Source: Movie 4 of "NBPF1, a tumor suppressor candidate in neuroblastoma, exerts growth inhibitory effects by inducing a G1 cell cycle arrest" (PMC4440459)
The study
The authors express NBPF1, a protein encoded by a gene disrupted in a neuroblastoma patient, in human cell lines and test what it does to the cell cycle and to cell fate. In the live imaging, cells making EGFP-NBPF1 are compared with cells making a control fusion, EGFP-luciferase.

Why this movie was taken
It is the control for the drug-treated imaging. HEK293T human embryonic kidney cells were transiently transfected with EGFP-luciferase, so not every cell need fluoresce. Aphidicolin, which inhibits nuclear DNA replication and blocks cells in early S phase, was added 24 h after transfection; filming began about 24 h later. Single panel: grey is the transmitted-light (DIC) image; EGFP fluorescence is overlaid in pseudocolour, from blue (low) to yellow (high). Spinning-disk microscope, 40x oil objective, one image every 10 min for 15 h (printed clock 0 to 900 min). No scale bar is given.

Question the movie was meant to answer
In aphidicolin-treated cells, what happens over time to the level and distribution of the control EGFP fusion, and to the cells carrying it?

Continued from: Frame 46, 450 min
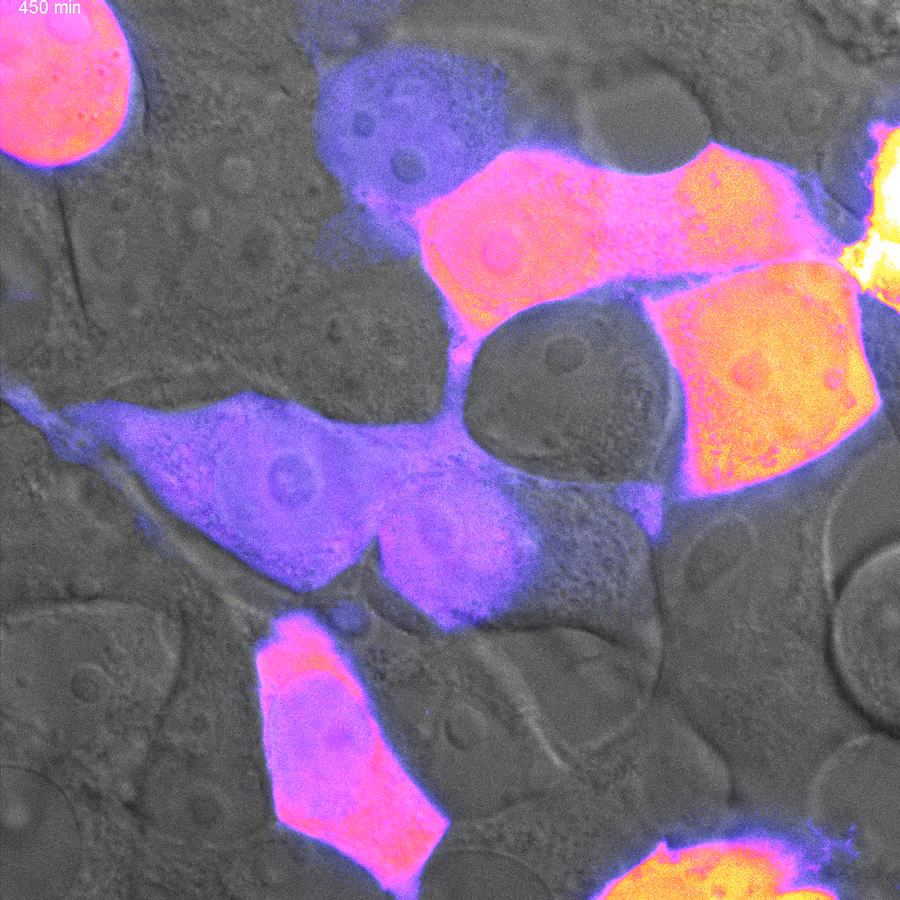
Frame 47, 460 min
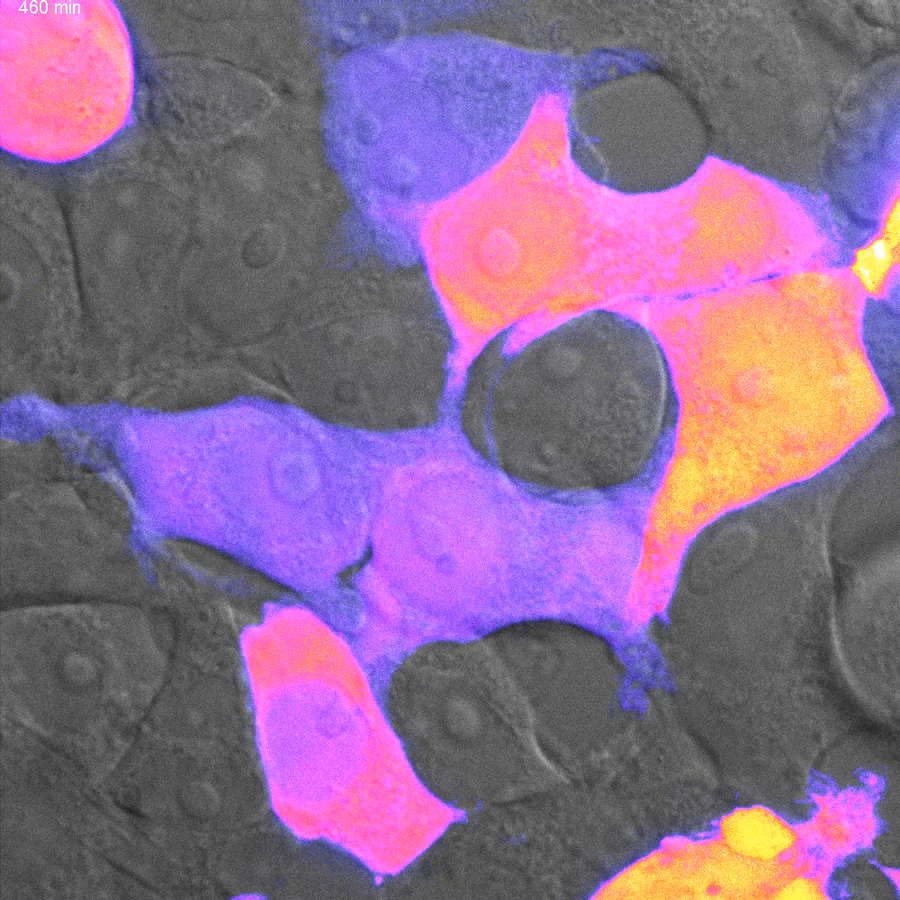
The aphidicolin-blocked cells mainly reveal their basal layer again as focus drops. The low processes seen at 400 min return together: the strong expresser's long foot lies along the pair's right-hand cell, the upper expresser's spike and fine thread pass the enclosed unlabelled cell, and EGFP-luciferase fills the granular area to its edge. Their recurrence suggests lasting, substrate-level extensions rather than rapid regrowth. The right-hand cell's lobe ends in a frayed tip, probably an actin-rich, exploring edge.

The upper expresser remains concave around the smooth, rounded space even here, with a horn on each side and a fine fibre along its margin. That the space stays empty down to the basal layer favours a true cell-free gap, with the margin probably held taut between anchored corners.

The very bright edge cell shrinks to a narrow piece in this plane, consistent with a raised body on a small foot. The lower expresser's nucleus again clearly contains less EGFP-luciferase than its cytoplasm, weighing against nuclear import. Brightness gains follow the focus change, and I see no clear division or death.

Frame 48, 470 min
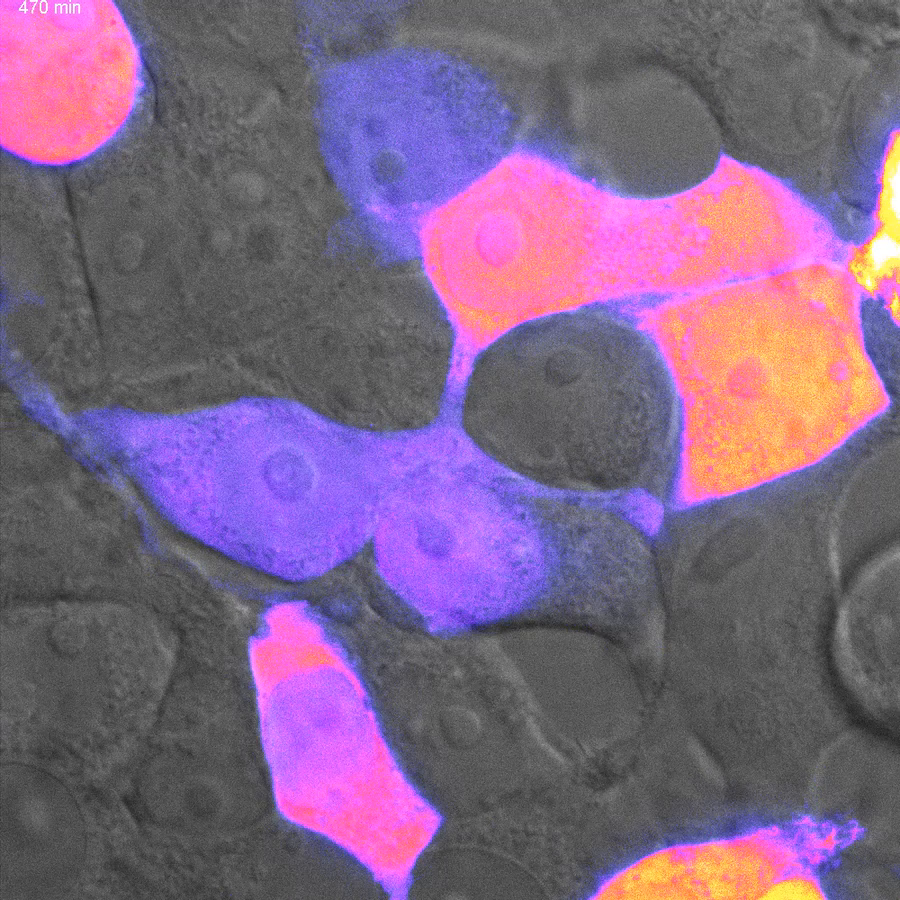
The aphidicolin-blocked cells show their upper layer again as focus apparently rises, so the simultaneous loss of the strong expresser's foot, the upper expresser's fine thread and the frayed lobe tip is not retraction. The granular area loses most of its EGFP-luciferase while keeping its texture and the outline the lobe had at 460 min. The signal fades gradually from the right-hand cell's body outward, again fitting one cell whose lobe slopes below the fluorescence plane.

One extension does reach this height: a narrow, knob-ended arm from the pair remains between the enclosed cell and the lobe, probably squeezed upward. The upper expresser's inner horn shortens to a blunt shoulder while its outer horn persists, suggesting that the inner horn lies lower, although some retraction is possible.

The very bright edge cell broadens again, as expected for a raised body. EGFP-luciferase remains depleted in the lower expresser's nucleus but fills the right-hand cell's nucleus outside its nucleolus. Visible interphase nuclei persist, with no clear division or death.

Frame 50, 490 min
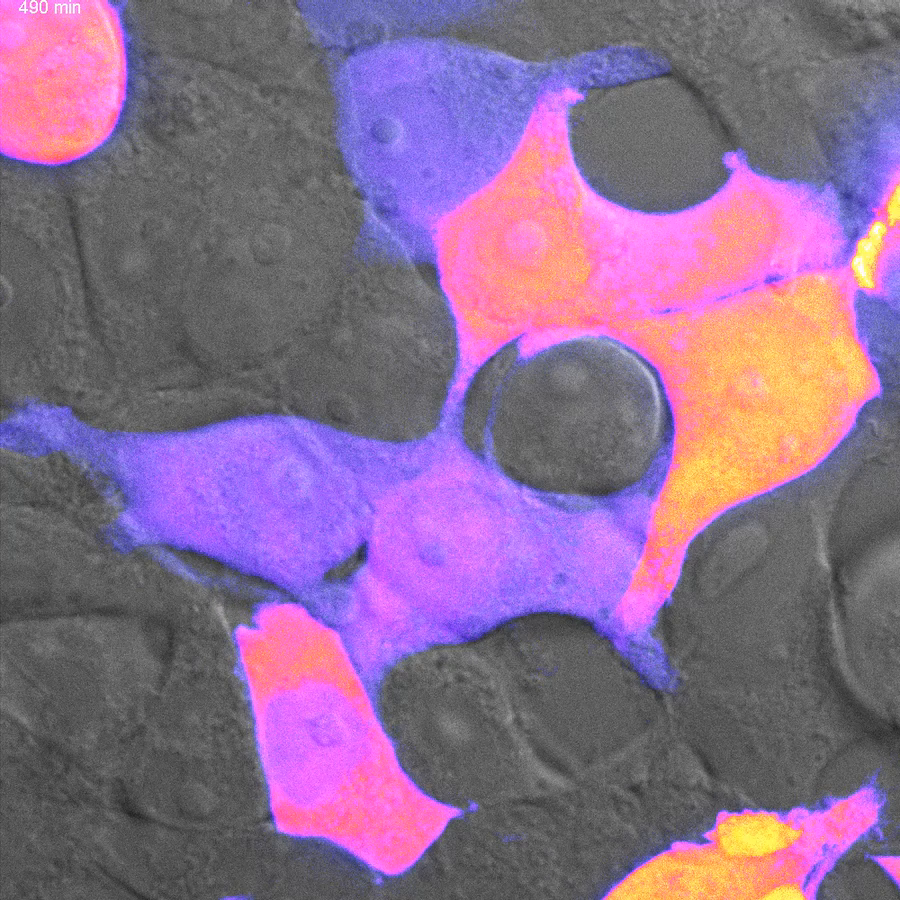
The aphidicolin-blocked cells again show their basal layer after a focus drop, so the return by 480 min of the strong expresser's foot and the right-hand cell's lobe is not new growth. In the similar planes at 480 and 490 min, the changes are small. The lobe's frayed tip gathers into a smoother point, and faint EGFP-luciferase wisps near its concave edge mostly fade, suggesting retracting filopodia or fibres. The bottom expresser's extension stays out as a coherent arm, with a bright, lumpy body lying at its base.

The smooth space beside the upper expresser has widened and stays without texture or a nucleus, which strengthens the case for a cell-free gap. The upper expresser's concave edge between two horns is then probably pulled taut by actomyosin between anchored corners.

The enclosed unlabelled cell has a small, round outline here but still shows a nucleolus, arguing against mitosis. EGFP-luciferase remains depleted in the lower nucleus. Slight brightening in the strong expresser and right-hand cell from 480 min is too brief to establish accumulation.

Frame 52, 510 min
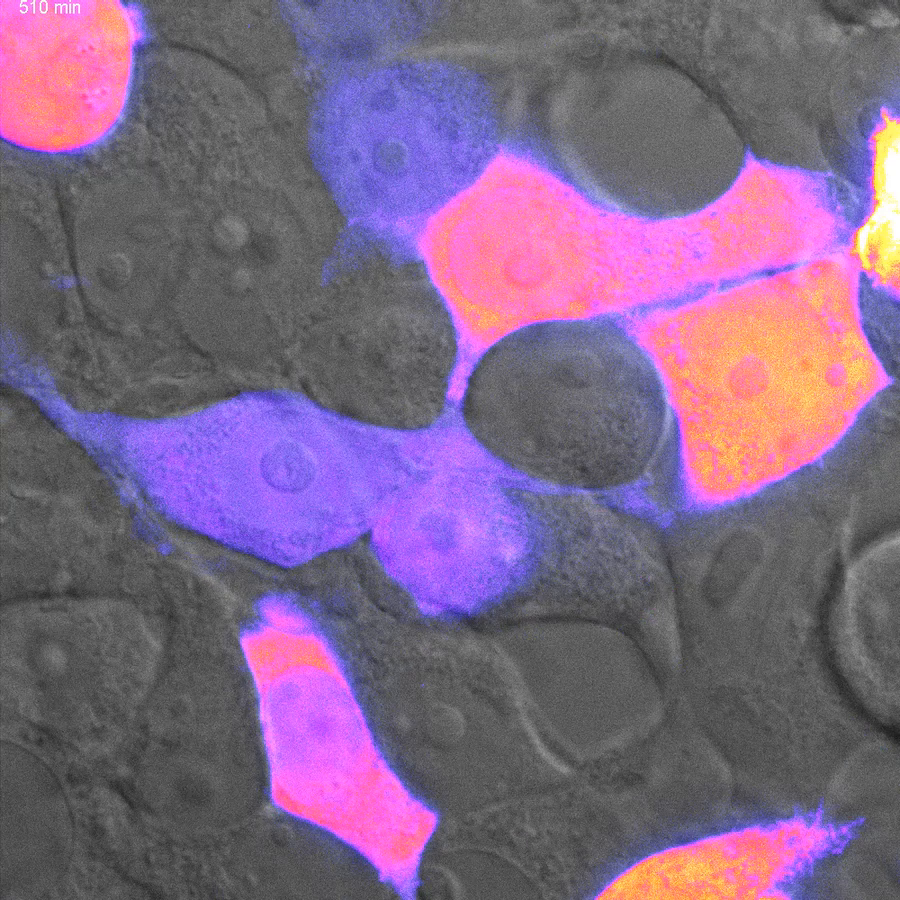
The aphidicolin-blocked cells rearrange little. The abrupt reshaping at 510 min comes from focus apparently rising to their upper layer. While the plane was still basal at 500 min, the strong expresser's foot put out small spiky fringes and the bottom expresser's arm tip frayed and curled, probably through filopodial activity or partial detachment. The later loss of the foot, the upper expresser's inner horn and the broad lobe is not retraction.

The pair's right-hand cell now looks compact, but a visible nucleolus argues against mitotic rounding. The neighbouring granular lobe again loses EGFP-luciferase as it falls below the fluorescence plane. The smooth space beside the upper expresser widens in this plane yet stays featureless, which fits a gap between dome-shaped cells.

The strong expresser shows rounded nucleoli with less EGFP-luciferase than the surrounding nucleoplasm. The lower expresser's nucleus is still dimmer than its cytoplasm but less so than in the equally high plane at 470 min; a first leak of fusion into the nucleus is possible, though one plane cannot show it. I see no division or death; the raised edge cell's brightening tracks focus, so it does not show reporter accumulation.

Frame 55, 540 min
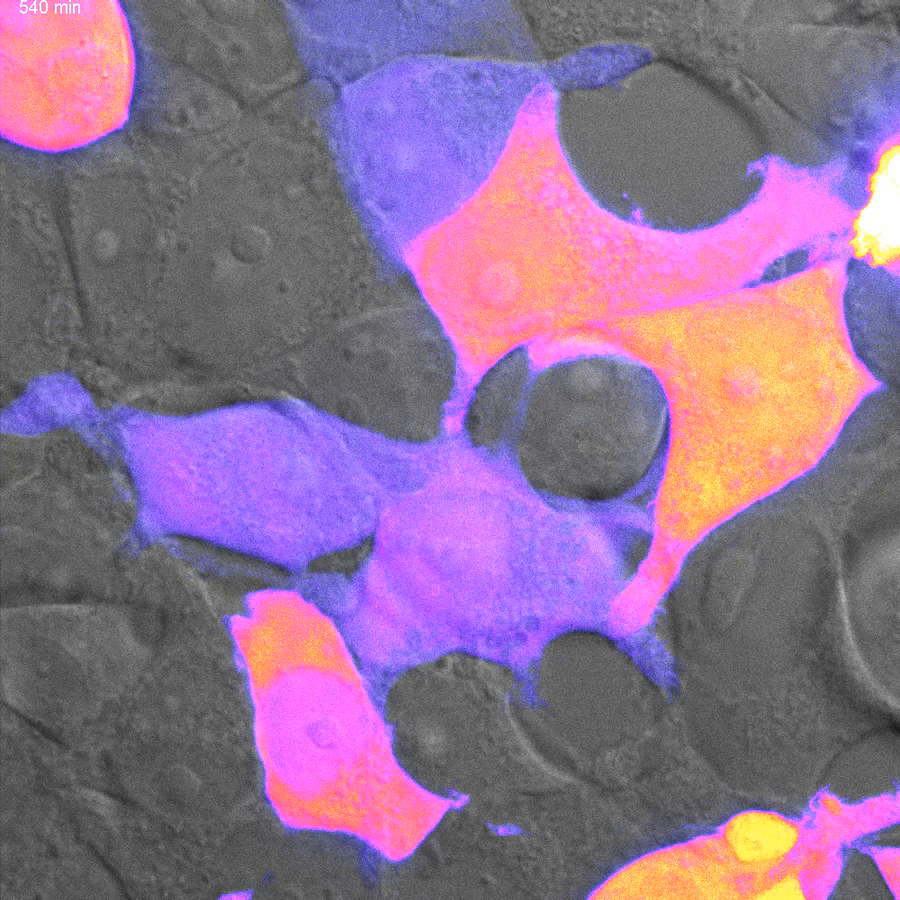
The aphidicolin-blocked cells hold their upper-layer arrangement through 530 min, then apparently reveal their basal layer again as focus drops at 540 min. The abrupt return of the right-hand cell's broad lobe, the strong expresser's foot and the strand beside the enclosed unlabelled cell is therefore not a burst of growth. The foot ends bluntly against the lobe, whose lower edge stretches into pointed, frayed corners around a smooth space, probably adhesions under actomyosin tension. Small EGFP-luciferase-positive specks on the upper expresser's concave edge may be retraction remnants, consistent with a cell-free gap there.

The bottom expresser's very bright, rounded body is back with the basal plane, as at 480-500 min, so it is a lasting low structure rather than a new bleb; it could be part of an overlapping cell.

The lower expresser's nucleus is now distinctly brighter than in the similar basal plane at 500 min, although its cytoplasm and the neighbouring expressers have hardly changed. It still looks dimmer than the nearby cytoplasm, but its exclusion of EGFP-luciferase has weakened, probably by entry through a leakier nuclear envelope. Reporter level otherwise barely changes, so accumulation remains unproven. I see no division.

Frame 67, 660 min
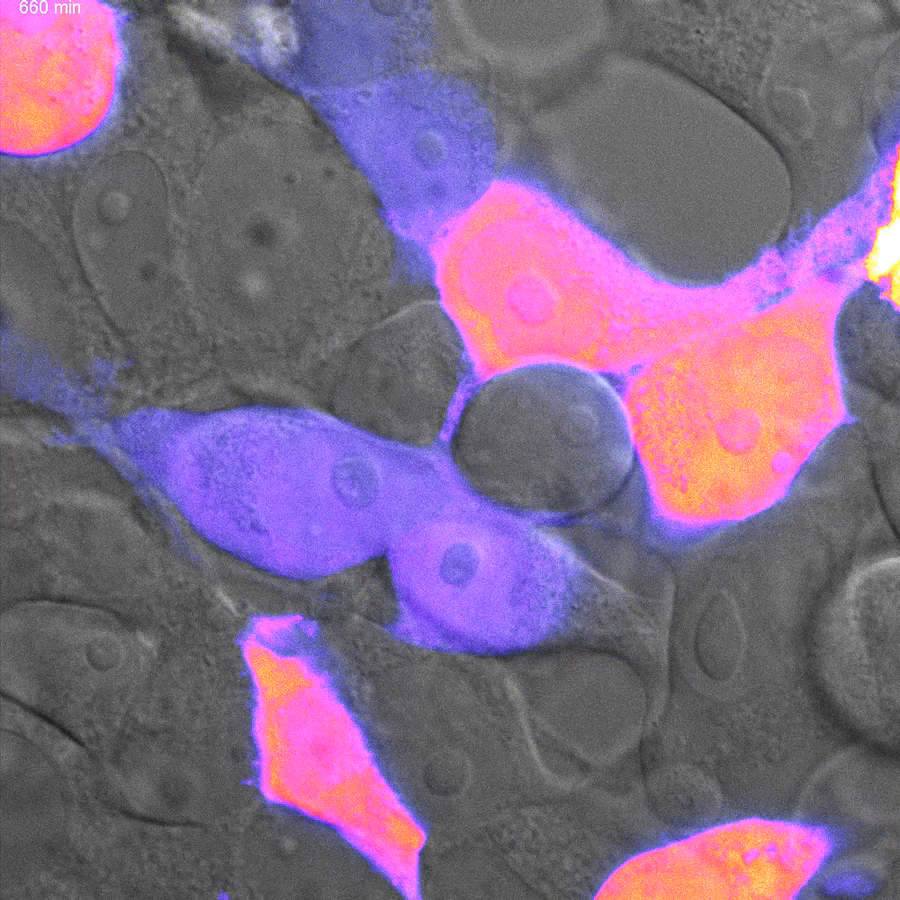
The lower expresser is losing its nuclear exclusion of EGFP-luciferase. In similar basal planes its nuclear signal rises until about 580-590 min, when it roughly matches the cell's average cytoplasm, though thick cytoplasm beside the nucleus stays brighter. The cell also shrinks by about a tenth and brightens modestly by 640 min, while other main expressers do not. A leakier nuclear envelope and slow contraction are the likeliest causes, and possibly early stress.

An unlabelled cell at the upper edge probably dies. Its cytoplasm fills with granules and bubbles at about 570-600 min, a smooth swelling balloons out at 610-620 min, and refractile remains follow.

Other cells stay in interphase and crawl around each other. From about 600 min the strong expresser pushes a blunt protrusion from its inner margin under the enclosed unlabelled cell, probably by actin-driven spreading. The thin strand there fades, and at 660 min, when focus apparently rises, one round body with a nucleolus sits above, so the strand crossed beneath a single cell. Threads on the upper expresser's concave edge curl freely into the cell-free gap.

The bottom expresser's bright body keeps its place to 640 min. Dimming and loss of foot and lobe at 660 min follow focus. I see no division.

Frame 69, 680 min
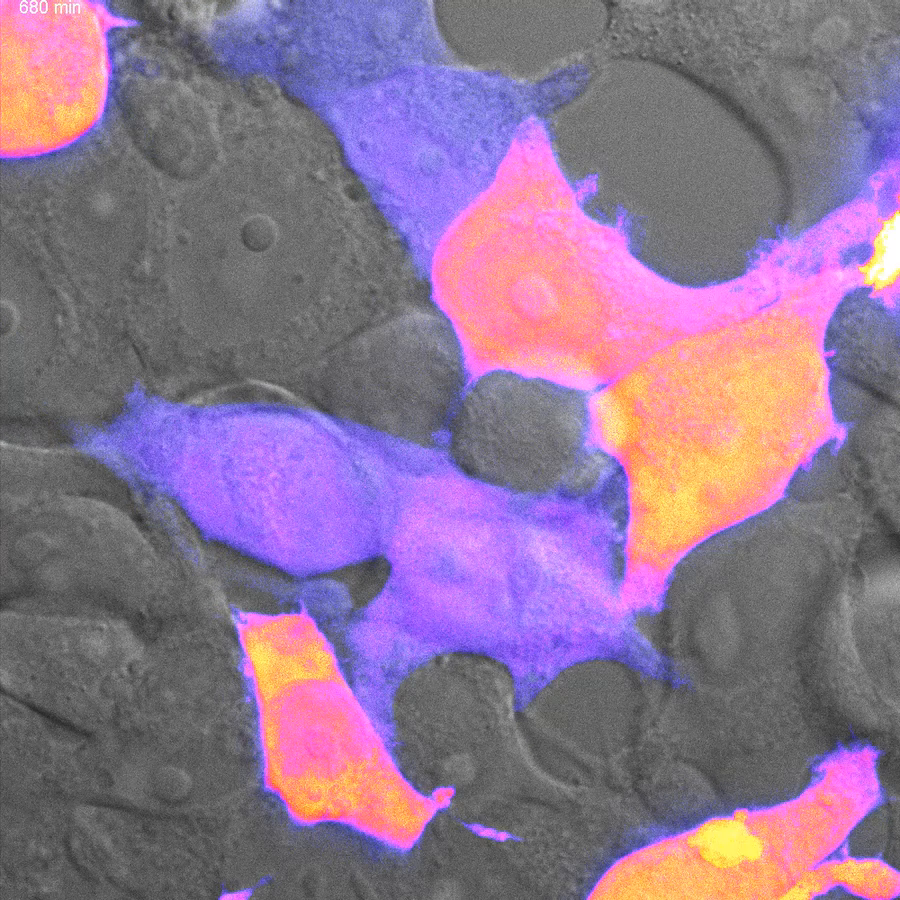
The aphidicolin-blocked cells mostly keep their arrangement while the focus steps down to their basal layer. The strong expresser lengthens toward the pair, the pair's right-hand cell broadens, and the upper expresser regains its inner horn and spiky edge, all in parallel. This suggests existing low extensions rather than coordinated growth. The enclosed unlabelled cell has a narrower footprint, as expected for a dome, with the strong expresser's inner margin reaching under its side. EGFP-luciferase spreads progressively across the granular area, as expected for the right-hand cell's own sloping lobe.

The lower expresser's long tail at 670 min and its blunt end, small knob and nearby sliver at 680 min are also a change of plane. The same blunt end, knob and sliver were present in the basal plane at 640-650 min, so the tail probably belongs to a higher level of the cell. What does continue is the cell's slow narrowing and brightening, and its nucleus, though still visible as a paler oval, excludes much less EGFP-luciferase than it did before 540 min.

The bottom expresser's bright body recurs in this low plane and now carries small buds. Brightening elsewhere follows focus, so accumulation remains unproven; I see no division and no clear death among the main expressers.

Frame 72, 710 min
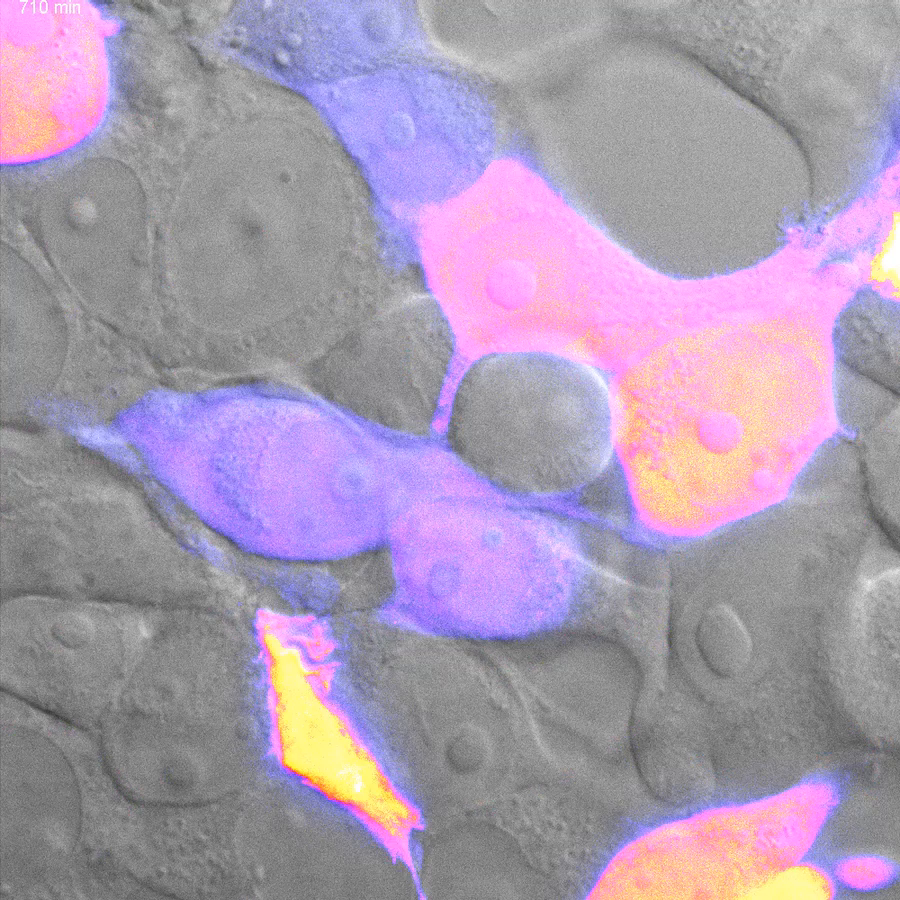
The lower expresser's slow contraction becomes sharp, the strongest sign of stress or death so far among these aphidicolin-blocked expressers. From 680 to 700 min, before the focus jump, its footprint shrinks by about another tenth while EGFP-luciferase brightens across it, and the nucleus, already partly filled, nearly matches the cytoplasm; neighbours do not brighten. By 710 min it is a thin spindle near the top of the scale, with ragged membrane at its upper end, a trailing thread and no recognisable nucleus. The transmitted-light background also jumps at 710 min and makes all cells look paler, but the spindle's rise remains after allowing for this. Loss of area and rising thickness probably concentrate existing fusion, since synthesis alone would hardly do this in 10-20 min. The pointed, frayed form argues against mitotic rounding and suggests detachment or early apoptosis, but death is not yet proven.

At 690-700 min a fine thread joins the cell's knob to the sliver beyond it, so the sliver is part of a stretched retraction fibre.

Focus apparently rises at 710 min, hiding the pair's lobe and the strong expresser's foot. Beside the bottom expresser, another very bright cell comes into view at the edge. The other main expressers keep interphase nuclei and nucleoli; I see no division.

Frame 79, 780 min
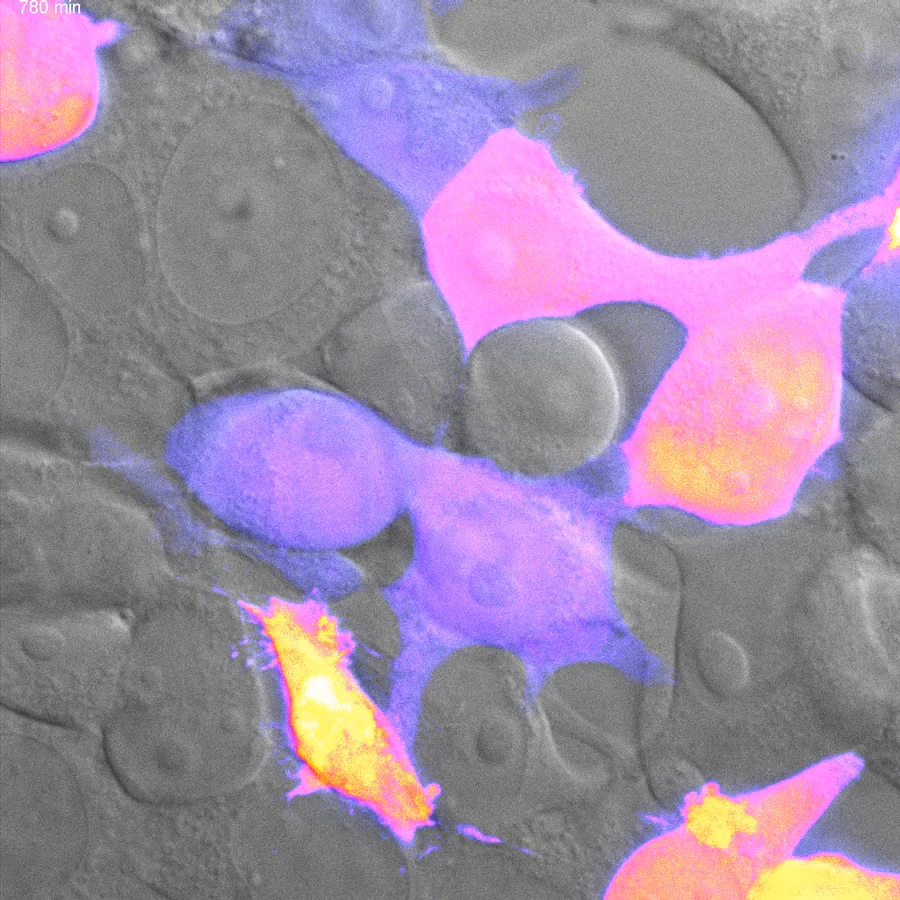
The strong expresser now truly withdraws its basal foot. After focus drops at 720 min, the foot shortens and thins by 740 min and is gone by 760 min, while the pair's right-hand lobe stays in view, so focus alone cannot explain the loss. The strong expresser's inner margin also recedes from the enclosed unlabelled cell, opening a smooth wedge that may be bare substrate. That unlabelled cell, angular in the low planes to 740 min, is nearly spherical by 770-780 min, so it is probably losing its grip too. The pair's left-hand cell draws in its outer tip, leaving faint strands. Together these changes suggest adhesion release and actomyosin contraction.

The lower expresser stays a very bright, contracted spindle with spiky edges and specks or threads around it, probably retraction fibres and shed membrane. It does not respread, and its EGFP-luciferase starts to fall slightly by 780 min at constant area, so lasting injury is likely but apoptosis remains unproven. The bottom expresser's bright body keeps putting out and losing small buds, as it has since 680 min, which fits blebbing of an attached or overlapping fragment.

EGFP-luciferase shows no sustained rise in the other main expressers, which remain in interphase; I see no division.

